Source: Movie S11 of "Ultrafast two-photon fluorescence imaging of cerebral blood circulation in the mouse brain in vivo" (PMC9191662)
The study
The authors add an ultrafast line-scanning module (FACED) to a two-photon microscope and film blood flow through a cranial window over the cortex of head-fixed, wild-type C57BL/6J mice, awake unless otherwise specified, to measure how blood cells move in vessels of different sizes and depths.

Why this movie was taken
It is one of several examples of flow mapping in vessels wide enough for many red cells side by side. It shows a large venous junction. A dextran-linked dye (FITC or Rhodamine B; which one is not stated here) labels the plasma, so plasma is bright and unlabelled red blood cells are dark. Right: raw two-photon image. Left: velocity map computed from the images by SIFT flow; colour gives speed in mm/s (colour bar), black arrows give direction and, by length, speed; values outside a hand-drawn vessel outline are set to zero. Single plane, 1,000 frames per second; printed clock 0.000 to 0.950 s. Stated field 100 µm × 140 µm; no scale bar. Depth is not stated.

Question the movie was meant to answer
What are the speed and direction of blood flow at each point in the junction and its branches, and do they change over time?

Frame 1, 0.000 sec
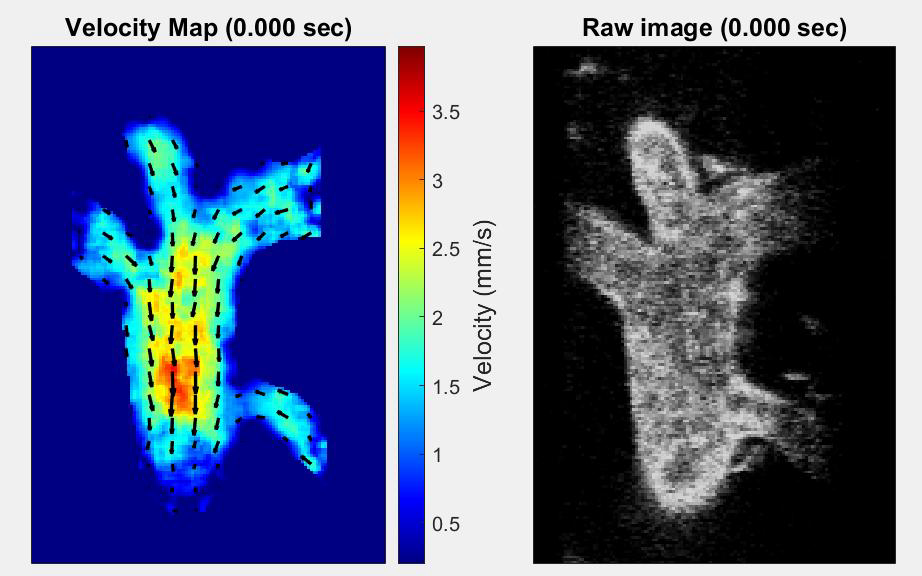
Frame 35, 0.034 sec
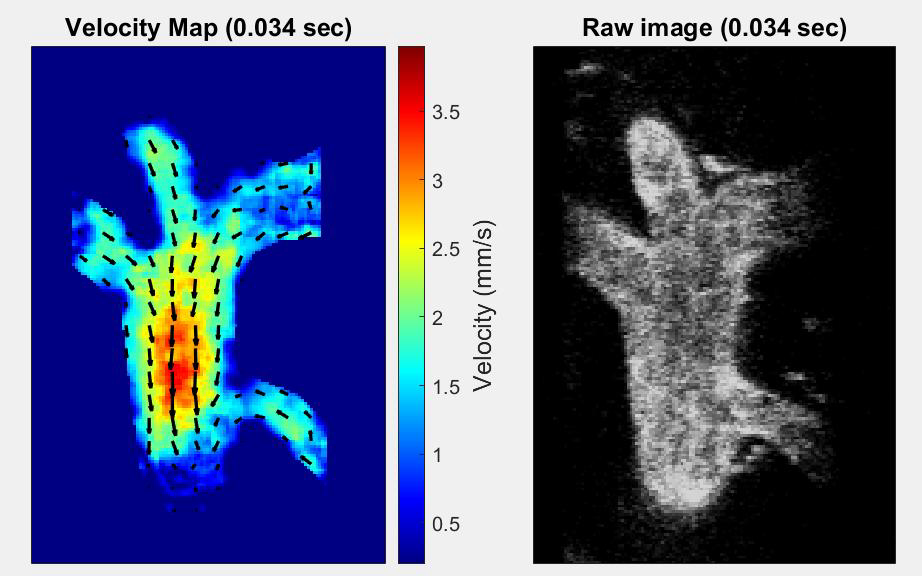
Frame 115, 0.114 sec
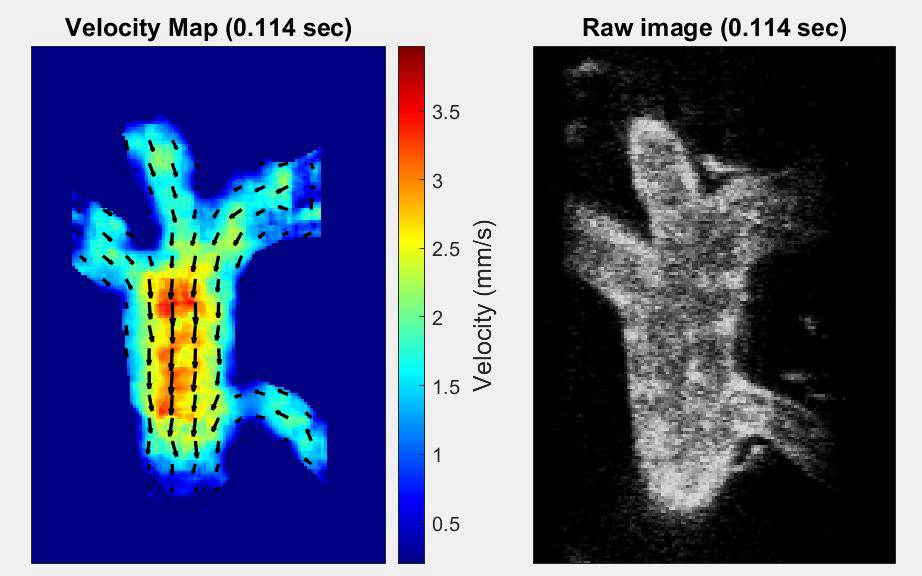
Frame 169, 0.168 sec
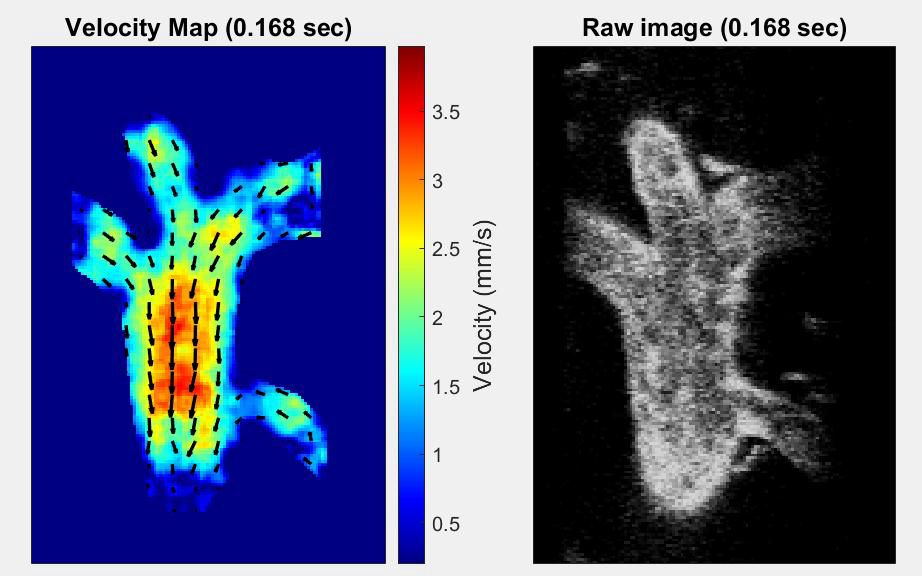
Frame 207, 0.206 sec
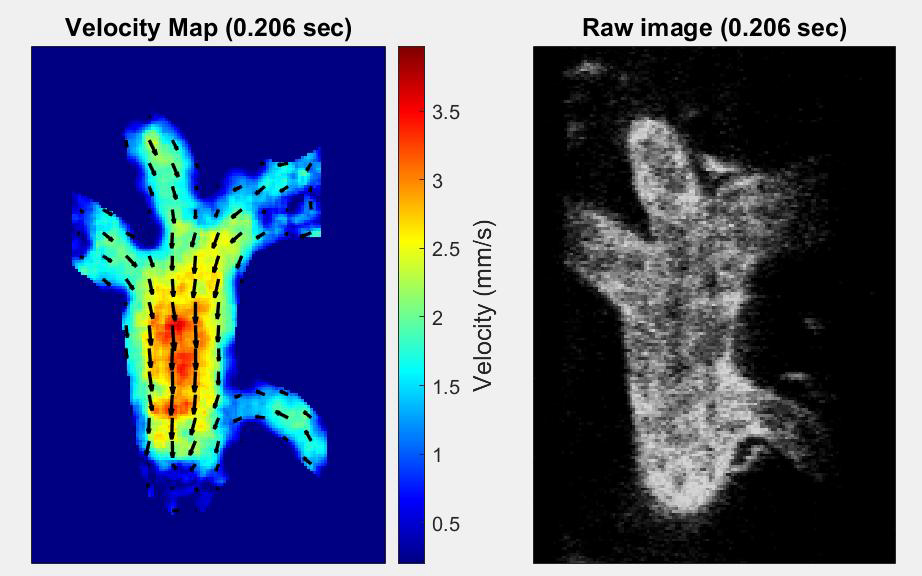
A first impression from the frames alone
Merged tributary blood stays layered, probably with unequal hematocrits side by side. Blood below the left tributary is brighter, a darker stream continues from the upper tributary, and a faint bright seam runs from the fork between them. The pattern persists while the trunk's cells are replaced many times. Low-inertia flow with little mixing is established physics. A hematocrit difference between feeders is inferred, since depth and illumination also change brightness. If real, one vein carries the separate signatures of several drainage territories.

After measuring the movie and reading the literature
Stripes in merged vein are mostly uneven illumination
In this vein junction the second dark lane and the central bright seam stay locked to the microscope's scan columns instead of following the blood, so they are most likely uneven laser-spot brightness and not unmixed blood; only a faint bright trail, about 20 micrometres long below the left fork, moves with the flow.

When venous tributaries merge slowly, their blood should run side by side with little mixing, so lasting brightness lanes could reveal feeders with different red-cell content. The decisive controls (rotating the field, a uniform slide, counting labelled cells) cannot be run on this movie, so the cause given here is inferred.

The lanes are real pixels. The average image shows a brighter left band, a dark lane, a thin seam, a second dark lane and a bright right rim, the same in all four quarters, while blood passes at about 2.6 mm/s.

Do they follow the blood? In most of the trunk, flow and scan columns are parallel and nothing can be learned. At the right-hand confluence, flow crosses the columns at 20-32 degrees. Blood on the second dark lane should drift about 9 columns (7 um); the lane stays at column 61 in 10 of 10 time blocks. Blood on the seam should drift 4.5 columns; it does not. The seam also weakens just below its supposed fork and strengthens further on. Two of three lanes are thus column-locked. The third, the left dark lane, drifts as a blood line would, and keeps 5-10% residual darkness after correction, so a partial blood contribution there is not excluded. Yet the left-to-centre step is already 1.3-fold in the upper branch, before the left tributary joins.

A column profile from upstream rows, with different source blood and oblique flow, predicts 11 of 11 trunk rows (r 0.91-0.97) and removes over half of the lane contrast in each. Two of three sister movies, S9 and S10, show column ripples crossing the flow; S8 does not, and the ripples there are weaker than here. The Methods state that the foci are unequally bright, and a later FACED paper reports the same. Uneven illumination is therefore the best explanation of the second dark lane and seam. Unequal hematocrit is not supported.

One feature moves with the flow. After correction a weak bright ridge below the left fork shifts from column 40 to 43, seen in 49 of 50 block-rows over about 20 um, with excess falling from 15-20% to 7%, then lost. It follows the streamline's slope but lies 1-2 columns to its left. That it is cell-poor plasma is untested. The nearest opened work is a simulation with a cell-free region at a confluence tip; poorly mixed cell streams are reported in microchannels. The source mentions only wall-side cell-depleted layers. It is one junction in one plane: a lead, not a result.

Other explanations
A) Side-by-side streams of unequal hematocrit (about 5% for dark2 and seam; up to about 25% as a partial contributor to the left/dark1 step). For: low mixing is established; dark1 follows a material line; residual 5-10% survives. Against: most of the step exists before the left tributary joins; dark2 and seam do not follow flow.
B) Seam = plasma from the upper/right fork (about 5%). For: begins near that apex. Against: seam/dark1 falls to 1.07-1.10 at rows 60-66 and then rises to 1.3; stays at 54-57 in 10 of 10 blocks where the streamline goes to 51.5.
C) Short cell-poor trail from the LEFT fork: seen as a residual bright ridge in 49 of 50 block-rows (10 blocks x rows 72-96), moving from column 40 to 43, mean excess 16, 20, 15, 11, 7%; lost at rows 102-108 (5 of 10 each). The streamline there is 42.7, 44.1, 45.0 at rows 80, 90, 100, so the ridge follows its slope but lies 1-2 columns to the left. That it is plasma is untested; about 55%. Wall fluorescence or optical blur at the apex is the rival; reference rows lie in the same trunk.
D) Depth tilt or absorption: contributes to broad shading; cannot make narrow vertical lanes through oblique flow.

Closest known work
For the lanes: PMC9191662 (opened) states the uneven foci; it does not point to these lanes. PMC13441978, FACED 2.0 (passages opened): focus power along the line has mean 0.80, SD 0.12 of peak, and tiled fields show dark vertical edges. Same class of artefact, later instrument, no vein lanes.
For the trail: nearest is PMC4735796 (passages opened), a 2D simulation with a cell-free region at the tip of a converging bifurcation. PMC6941945 (passages opened): 10 um channels, two-peaked cell profile after a confluence attributed to lack of mixing, citing earlier work with a central cell-depleted layer after Y confluences. Left as new at most: one possible in vivo cortical-vein example.
PMC3935927 and PMC4065105: seen only in search lists, not opened.

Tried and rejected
Wall-versus-lane jitter: image motion under 0.4 px SD, too small to decide. Matching S11's column pattern to S9/S10: best r 0.86-0.88 at a 19-21 column offset, about 0.6 at -6/-7, near -0.1 to -0.3 at zero; quasi-periodic, so not used. Variance/mean as a gain test: ambiguous. Dark1 as evidence for column locking: dropped, since a material line predicts the same drift.

